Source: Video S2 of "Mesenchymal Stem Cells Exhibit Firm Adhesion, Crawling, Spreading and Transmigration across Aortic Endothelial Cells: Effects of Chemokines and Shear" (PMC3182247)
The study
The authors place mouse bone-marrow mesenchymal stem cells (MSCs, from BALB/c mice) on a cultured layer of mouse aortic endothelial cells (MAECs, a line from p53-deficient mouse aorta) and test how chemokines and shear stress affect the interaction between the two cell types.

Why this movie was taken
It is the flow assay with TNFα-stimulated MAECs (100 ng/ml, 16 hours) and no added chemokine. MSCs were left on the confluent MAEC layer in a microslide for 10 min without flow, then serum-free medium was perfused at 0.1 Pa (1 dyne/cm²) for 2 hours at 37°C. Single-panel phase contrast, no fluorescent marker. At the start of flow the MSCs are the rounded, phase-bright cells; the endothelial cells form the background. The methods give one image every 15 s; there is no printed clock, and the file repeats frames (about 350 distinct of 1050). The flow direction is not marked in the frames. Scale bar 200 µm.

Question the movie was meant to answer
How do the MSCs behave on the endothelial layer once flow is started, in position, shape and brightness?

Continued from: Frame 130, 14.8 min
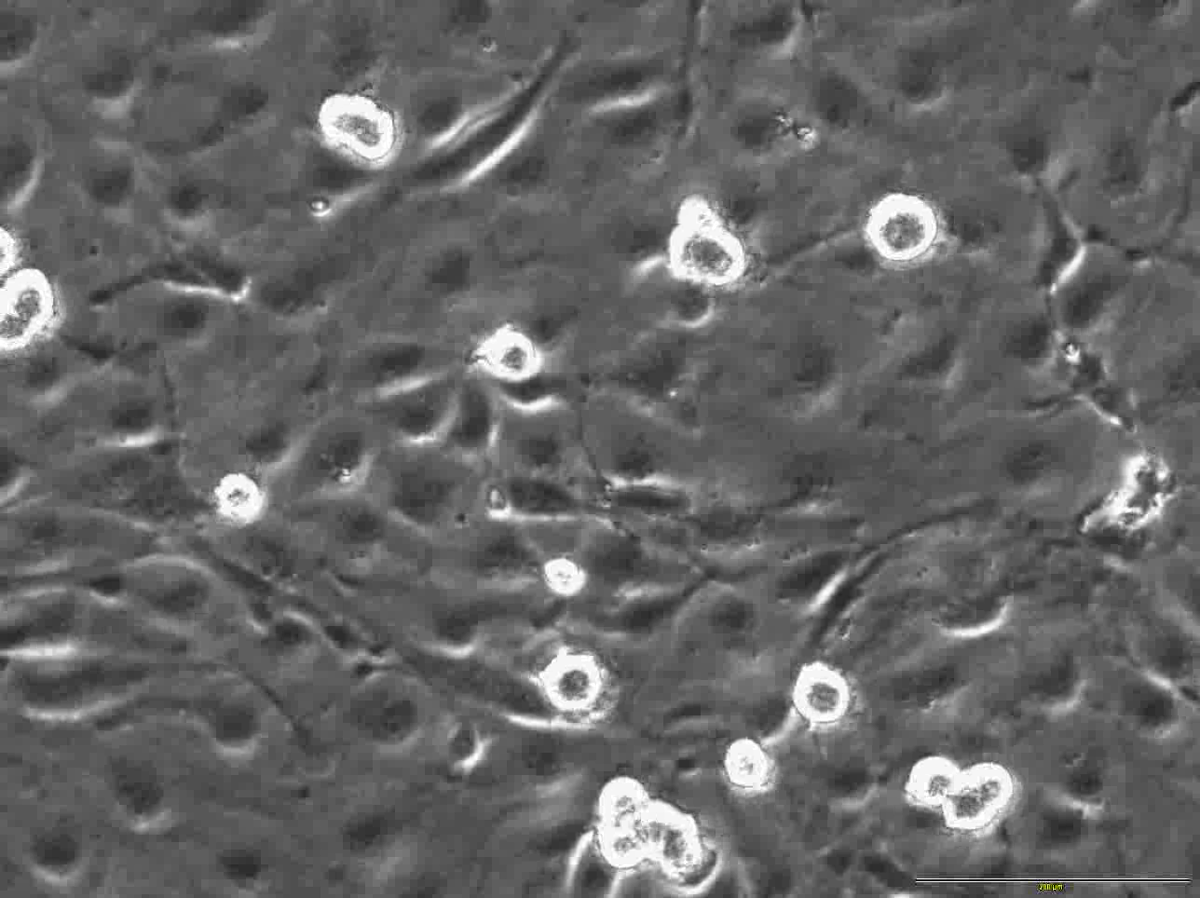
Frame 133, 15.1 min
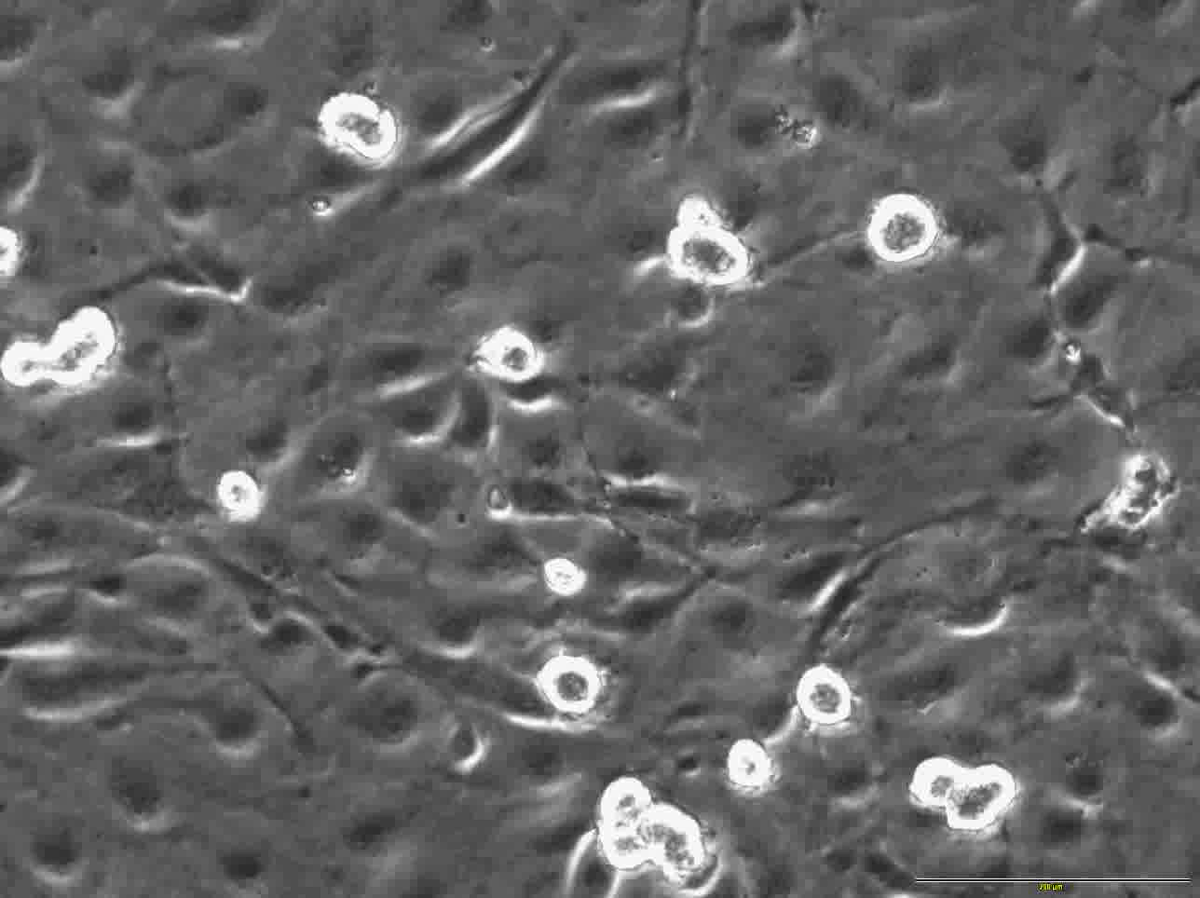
An MSC group beside the upper-left endothelial ridge loses part of its anchorage and is caught again. Between 14.8 and 14.9 min the large MSC jumps about 50 µm across the layer, bringing a smaller attached partner into view, then shifts only a few micrometres more by 15.1 min. The neighbour it had been lying against stays behind, so their contact was weaker than that neighbour's hold on the layer.

This is too fast for crawling, yet a free cell near the surface at 0.1 Pa would probably cross the field within seconds. The abrupt stop therefore suggests a surviving tether, a swing around the partner's contacts, or new bonds formed after a short roll. The partner's earlier position is hidden, so these cannot be separated, and the arrival of a different pair is not strictly excluded.

Elsewhere, MSCs shift only slightly, one near the long endothelial ridge moving opposite to its neighbours. None spreads.

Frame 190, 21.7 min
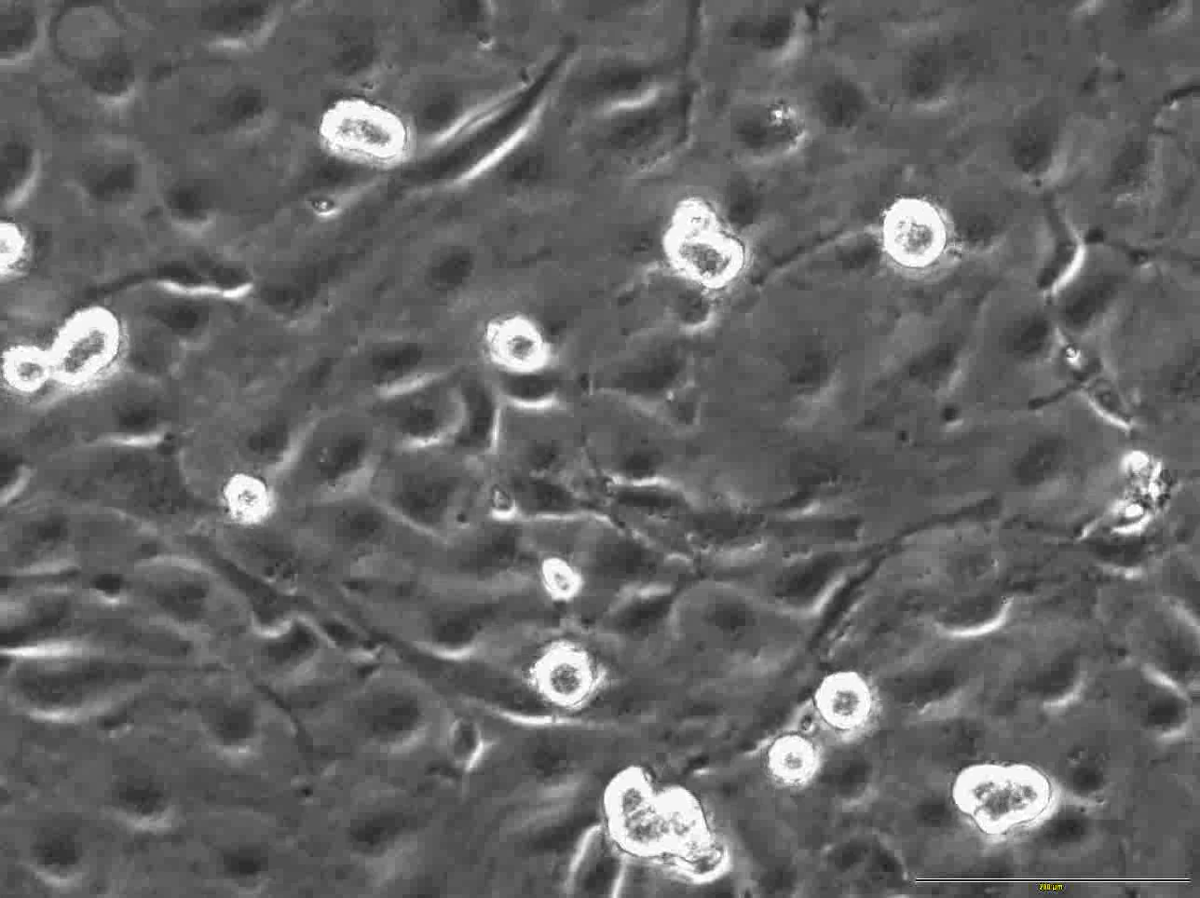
The MSCs stay attached over these six and a half minutes, but their hold is yielding rather than fixed. The small MSC near the end of the curved endothelial ridge travels about 30 µm, gradually and faster toward the end, while its larger neighbour moves about 15 µm the same way. They are not pulling each other together, since the larger one moves away from its follower. Around 5 µm/min is fast for MSC crawling seen elsewhere, so drag-assisted creep, with bonds breaking and re-forming, seems likelier. The lower right pair shifts nearly as far in that direction, but the MSC at the long ridge moves several micrometres against it, so local traction or contraction probably contributes.

The MSC pair and the bottom clump partly lose their clefts, consistent with compaction or overlap. The central MSC loses its point and rounds up, the opposite of spreading. The lumpy cell becomes more beaded, which favours blebbing or death without settling its identity.

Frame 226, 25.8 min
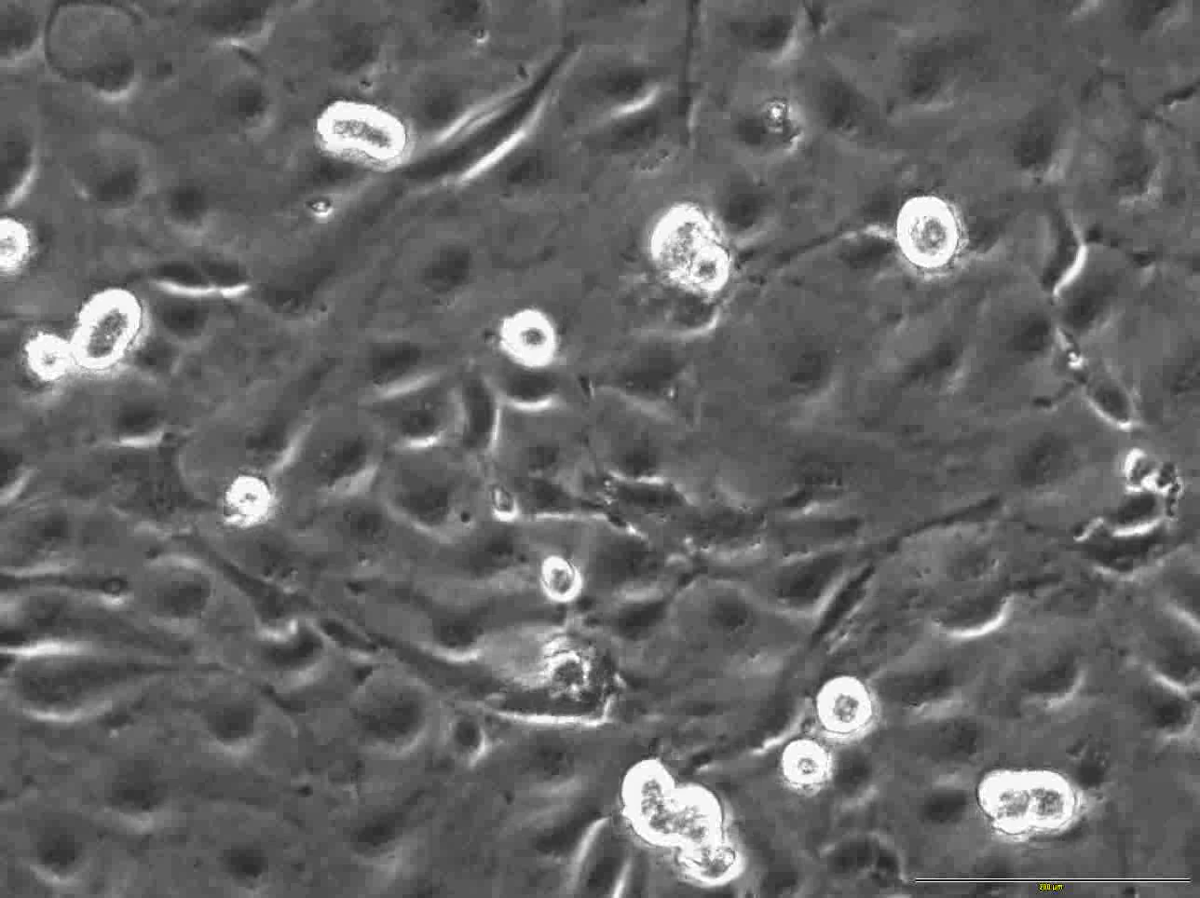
Spreading now takes over in one MSC. The MSC at the end of the long endothelial ridge, which has carried a narrow granular skirt since its first minutes under flow, widens that edge into a ragged, low fringe from about 22.3-23.0 min while its body is still tall; the body then sinks and loses most of its halo by 25.1 min. Edge first, body second fits actin-driven protrusion gaining new adhesions, which should lower drag and share the load. This MSC often moved against its neighbours, which supports the earlier guess of traction. Lysis would also dim it, but the preceding fringe argues against that. Its position beside an endothelial border makes entry into the layer possible; phase contrast cannot show whether it lies above or below.

The upper central pair follows: a fringe appears by 23.7 min, and its halo thins. The lumpy cell breaks into a dark granular remnant and bright-edged dark areas that may be neighbouring endothelial cells, so its type and fate stay open.

Most others stay round, and several creep 10-20 µm the same way, so adhesion is maturing cell by cell.

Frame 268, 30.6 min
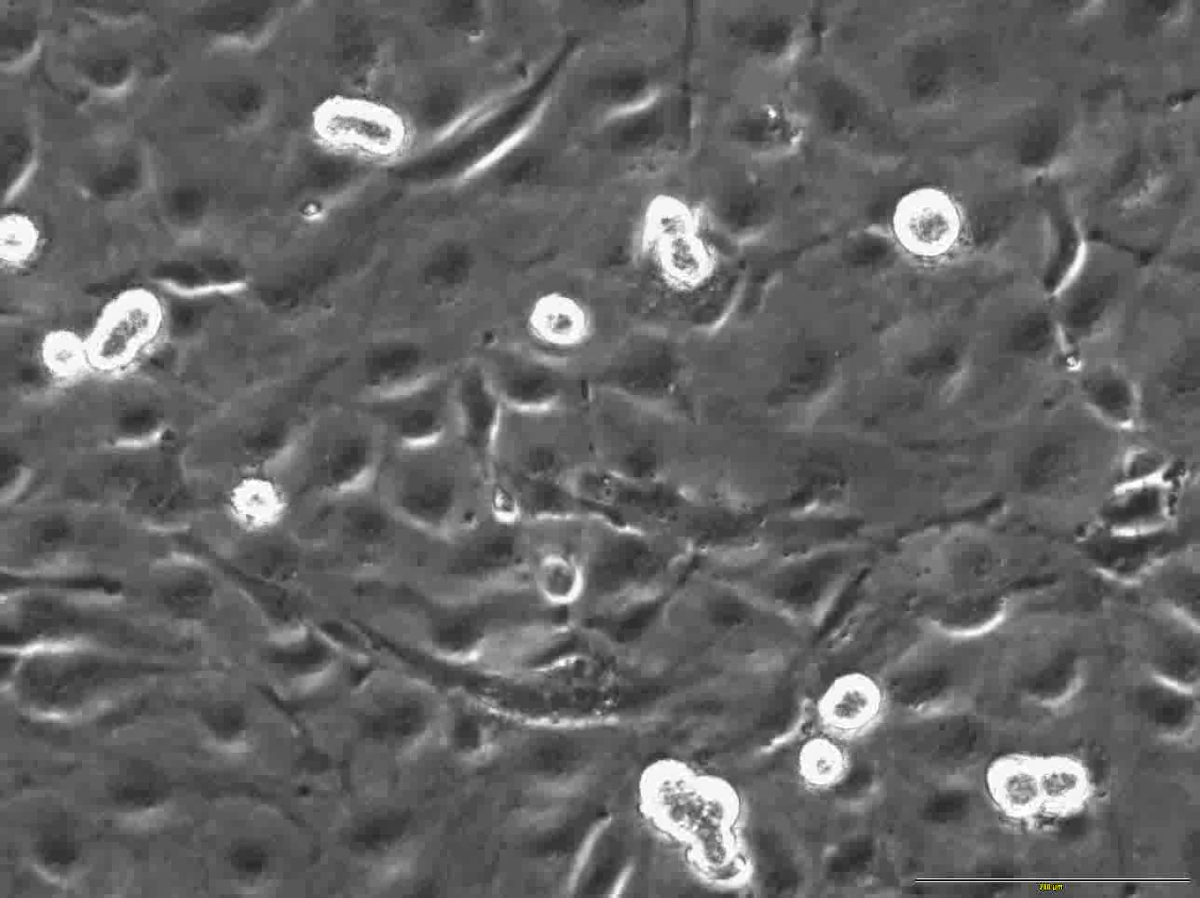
The first spreading MSC has now flattened almost completely, while most others remain tall. At the end of the long endothelial ridge, its last raised, bright part collapses by 26.6 min, and a low granular sheet then thins along the ridge. The retained granules and persistent patch support spreading over lysis. Probably, actin protrusion and new adhesions have converted a tall, drag-exposed cell into one nearly as low as the endothelium; whether it lies above or within that layer remains unresolved.

The small oval cell just above also sinks, its thick halo fading to a thin ring by 29.0 min, though its type is uncertain. The upper central pair narrows into two distinct bodies above a persisting dark fringe, so spreading there is partial. The lumpy cell sinks further; as it started out flat and dark, this says little about whether it is an MSC.

No tall MSC is lost. The central one creeps about 25 µm, fastest before 27.4 min, and several others move 10-15 µm similarly, consistent with drag-assisted creep. The lower right pair's cleft reopens, arguing against fusion.

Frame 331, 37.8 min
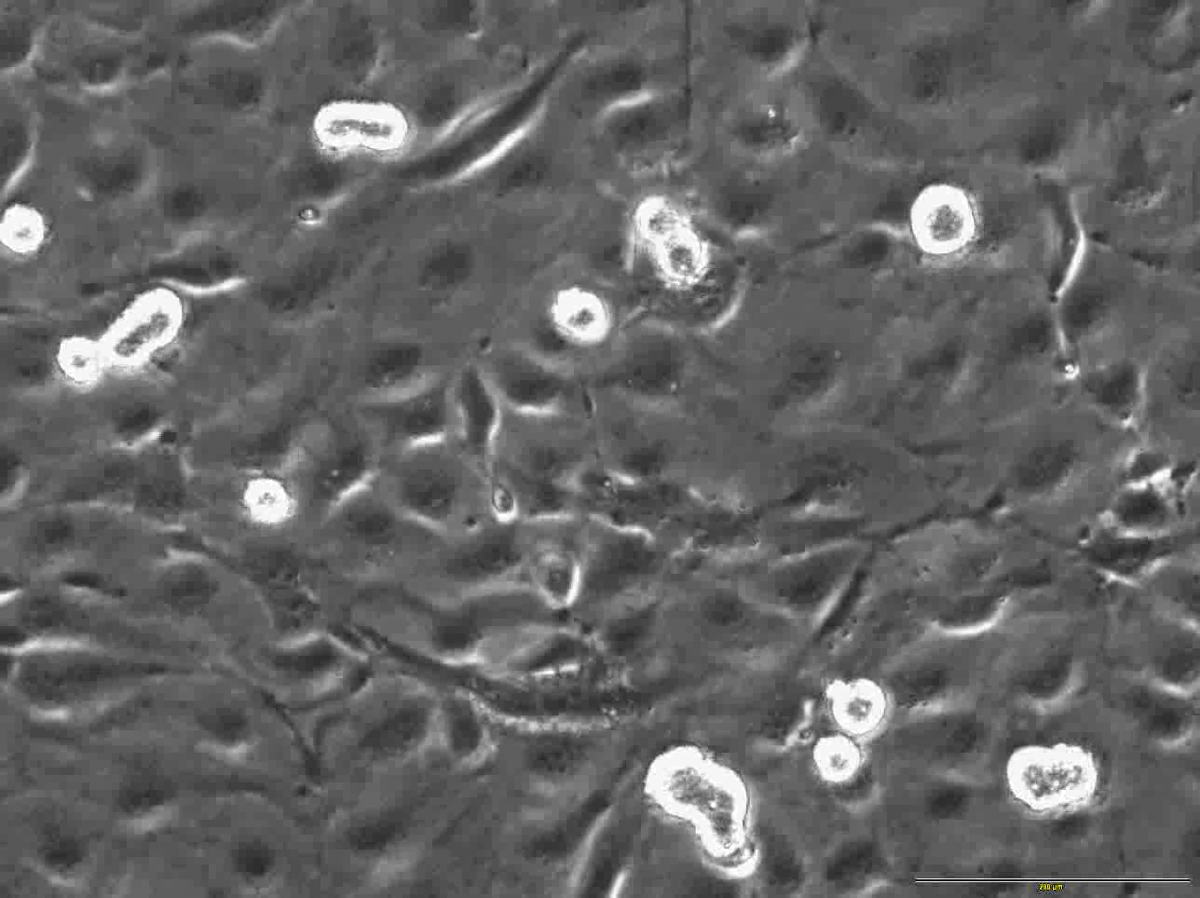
Spreading advances in the MSCs that had already begun it, while the tall ones go on creeping. The upper central pair widens its low, granular fringe on the lower right and extends a faint ragged patch on the opposite side. Its bodies lose more halo, and the upper one shifts several micrometres against the others' drift. Probably, actin protrusion and new adhesions are drawing volume into a lower, better-anchored cell. The small oval cell also fades further to a partial rim, although its type remains uncertain.

No tall MSC is lost. The central one moves about 17 µm quite steadily, and several others move about 10 µm the same way, still favouring drag-assisted creep. The upper-left elongated MSC scarcely moves, so anchorage varies.

The lower right pair closes its cleft again by 31.9 min and shortens, suggesting reversible compaction or overlap rather than fusion. In the nearby pair, the larger MSC rounds up and shows a small knob from about 34.2 min, perhaps a bleb or retained attachment, as its smaller neighbour draws closer.

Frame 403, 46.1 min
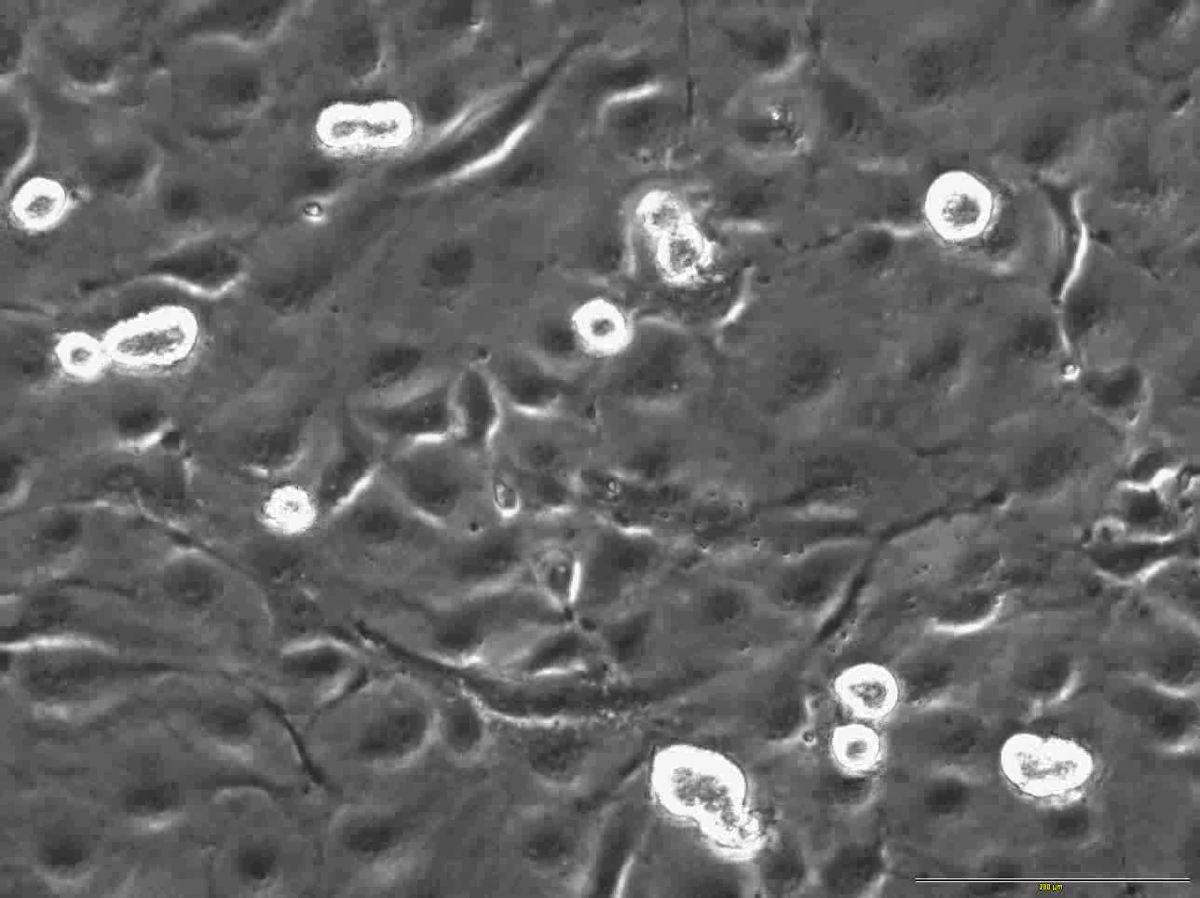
The tall MSCs keep moving without detaching, and their paths now diverge enough that drag alone explains them poorly. Over these eight minutes most gain 15-20 µm, but the central and lower-left MSCs veer one way across the shared drift, the far-left and upper-right ones veer the other, and the lower-right pair goes partly backward. Crawling, local pulling or uneven anchorage probably steers them, so I would weight drag-assisted creep less than before. The far-left MSC turns oval and shows a small dark process near its leading side from about 41.9 min, which could be an early traction-bearing protrusion.

The elongated MSC in the left pair pivots around its small partner, which hardly moves; the partner, or adhesion near it, probably acts as a hinge.

The flattened MSC along the long ridge loses its remaining bright streaks and blends further into the layer. The upper central pair stays only partly spread. Where the lumpy cell stood, one small round knob rises beside an endothelial border; that is too little to decide between blebbing, death and spreading.

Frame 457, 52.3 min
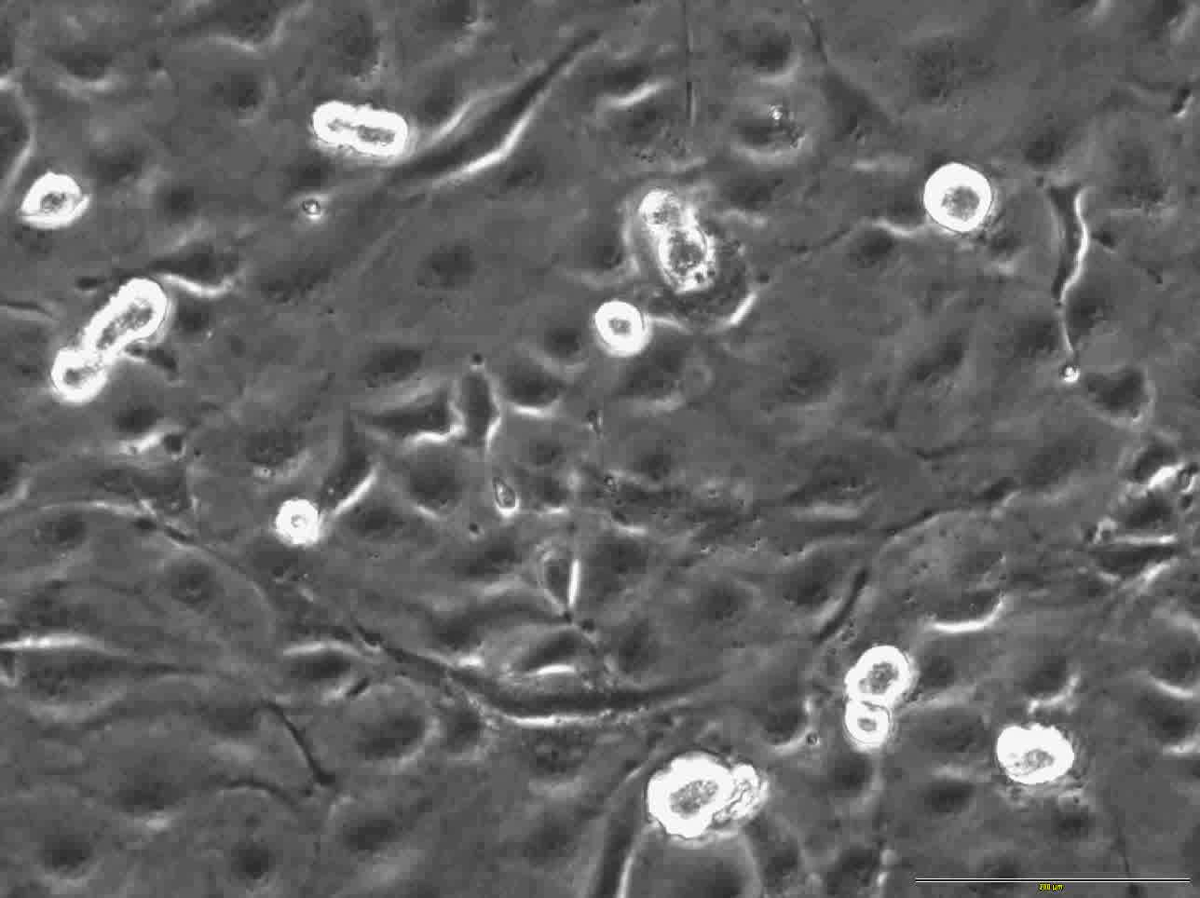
MSC groups are reorganising in place rather than being carried off, which points to forces made by the cells themselves. In the left pair the elongated MSC reverses its turn: having swung about 15° one way, it now swings back by more than 30°, while its small partner moves about 15 µm the opposite way. The pivot therefore lies between the two rather than at the partner, and a steady drag would not turn the pair first one way and then the other; changing traction, or a pull through their contact, probably does. A dark, ragged patch emerges beside their junction from about 50 min, perhaps a low protrusion, perhaps endothelium being uncovered. In the bottom clump the smaller member moves gradually around its larger neighbour, whereas the upper-left elongated MSC tilts the other way, so uniform drag is an insufficient explanation.

The far-left MSC advances about 10 µm and becomes pointed at the leading side, where its small process had been, supporting the idea of an early traction-bearing protrusion. The central MSC also advances, while the one at lower right retreats about 10 µm.

In the upper central pair the fringe widens and the lower body loses more halo, so spreading resumes there. No tall MSC detaches.

